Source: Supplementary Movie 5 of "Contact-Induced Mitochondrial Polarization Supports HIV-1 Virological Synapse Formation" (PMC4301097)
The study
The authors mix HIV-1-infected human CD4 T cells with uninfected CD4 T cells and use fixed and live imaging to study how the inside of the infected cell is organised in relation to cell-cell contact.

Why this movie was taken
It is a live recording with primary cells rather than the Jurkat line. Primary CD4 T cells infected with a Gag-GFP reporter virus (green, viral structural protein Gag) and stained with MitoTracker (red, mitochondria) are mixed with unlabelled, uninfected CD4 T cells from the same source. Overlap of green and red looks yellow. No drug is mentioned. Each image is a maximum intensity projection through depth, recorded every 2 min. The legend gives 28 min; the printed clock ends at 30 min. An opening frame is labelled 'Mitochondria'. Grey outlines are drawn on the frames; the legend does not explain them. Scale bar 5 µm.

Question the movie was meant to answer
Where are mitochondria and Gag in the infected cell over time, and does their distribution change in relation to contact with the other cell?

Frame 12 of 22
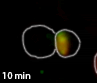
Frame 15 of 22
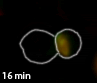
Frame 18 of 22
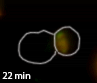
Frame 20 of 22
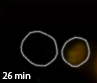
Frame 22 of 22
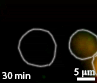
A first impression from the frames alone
Mitochondrial polarity toward the target is lost in the same 2 min interval as detachment. Frames: through 24 min about 80% of MitoTracker lies in the contact-side half although the interface is already narrowing. At 26 min the cells are apart and the share is about 42%, close to the 40% at first touch. Polarity survives partial loss of contact but not full release. My notes record the same drop in two companion pairs. Inference: contact may maintain the axis continuously, through a docked organising centre or by physically restraining the cell. Loss of polarity could instead come first and trigger release.

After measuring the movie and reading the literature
Infected cell loses its polarity on letting go
When an HIV-infected T cell separates from its partner, its mitochondria stop facing that partner within one two-minute frame, which the authors already state and plot for this same cell.

What cannot be answered comes first. At one frame every two minutes, with projected images and no centrosome or nuclear label, neither the order of events nor the cause can be tested.

An infected T cell has no fixed front. On meeting a susceptible cell, its mitochondria and viral Gag gather at the contact. The first reader noted that this arrangement vanishes in the interval in which the cells part.

That is seen in 3 of 3 filmed separations, one cell each. Here the MitoTracker share in the target-facing half is 0.42 at first touch, 0.76 two minutes later, 0.77 at 24 min, and 0.43 at 26 min, when the cells are apart; Gag falls from 0.80 to 0.45. Correcting for light from a bright neighbour leaves 0.78 to 0.44. The Jurkat pair (sm4) goes from 0.79 to 0.52 and the second primary pair (sm6) from 0.68 to 0.48. A cell making only transient contacts stays at 0.43-0.52.

Three measurements go against the fuller reading. The interface was not clearly narrowing: apposition is 19.0, 19.1 and 16.8 px in the last attached frames, within the earlier range, so survival through partial loss of contact is not shown. In sm6 the share fell from 0.86 to 0.60-0.68 while the cells still touched, so loss is not always all-or-none. Finally, the freed cell moves and the pattern changes direction, so turning may contribute. I first took this for a surviving rotated cap, but the rotated match (0.76) is exceeded by one pre-contact frame of the same cell (0.82), so I withdraw that. Contrast falls at release in all three pairs, which favours spreading, although tilt toward the viewer cannot be excluded.

The best explanation is that contact-dependent polarity collapses around release. That contact actively maintains the axis is inference; the paper's drug experiments address polarising, not release.

The result is already in the source paper. It says cells stayed polarised up to disengagement, 'after which mitochondria and Gag rapidly depolarized'. Figure 2A shows this same pair at 24, 26 and 28 min with flattening line scans, and Figure 1D the Jurkat pair. The figure citation and durations indicate that this file is Supplementary Movie 4, not 5. In killer T cells, centrosome retraction during detachment is described, and a review places it at or before separation.

What remains new is one pair with gradual loss. Interest is low.

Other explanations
1. Turning or tilting of a still-polarised cell, no dispersal: fits the direction change and cell movement (about 13 px between 24 and 26 min); against, contrast and offset roughly halve in the same step, and the rotated match is no better than one pre-contact frame. About 12%; tilt along the viewing axis cannot be tested here.
2. Polarity loss precedes and triggers release: 2 of 3 pairs are still strongly polarised in the last attached frame (0.77, 0.79), which argues against a loss more than 2 min ahead; 1 of 3 (sm6) had declined from 0.86 to 0.60-0.68 first, with apposition shrinking from about 17 to 8-13 px. About 13%; untestable at 2 min sampling.
3. Display, neighbour light, focus or drawn-outline artefact: light is real, but correction leaves the drop; focus cannot be checked independently in projections. About 5%.

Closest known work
PMC4301097 (opened): nearest; same result, same cell. Left as new: only the gradual in-contact decline in one pair. PMC3848349 (opened): the authors' abstract; polarisation on contact, not loss at release. PMC4448150 (opened, passages): killer T cells retracting from targets, n = 13; the centrosome starts to retract as the cell detaches and moves to a new uropod; same coupling, but a different synapse and reversed polarity rather than dispersal. PMC4113107 (opened, passages): review; the centrosome returns beside the nucleus or to the uropod, and retraction may help end the response 'at or before cell separation', the order the reader asks about. PMC6334456 (opened, passages): short Env accumulations ended by detachment of HIV donor and target; no mitochondria in the passages read. PMC3185721 (opened, passages): review; nothing on mitochondria at release in those passages.

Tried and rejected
A 'rotated cap' surviving at 26 min, which I proposed in my first version, is withdrawn as a finding: the rotated match (0.76) is exceeded by a pre-contact frame of the same cell (0.82), and the 0.14 residual offset equals that at -6 min. In sm6 the rotated match is high (0.94, 0.92), but the unrotated one is 0.66 and 0.42 and the mass is a compact central clump, so it does not decide. In sm4 rotation does not explain the change (best r = 0.47). Neighbour light: corrected, drop unchanged. Interface narrowing before release in the main movie: not seen. Separation in sm3: none seen.

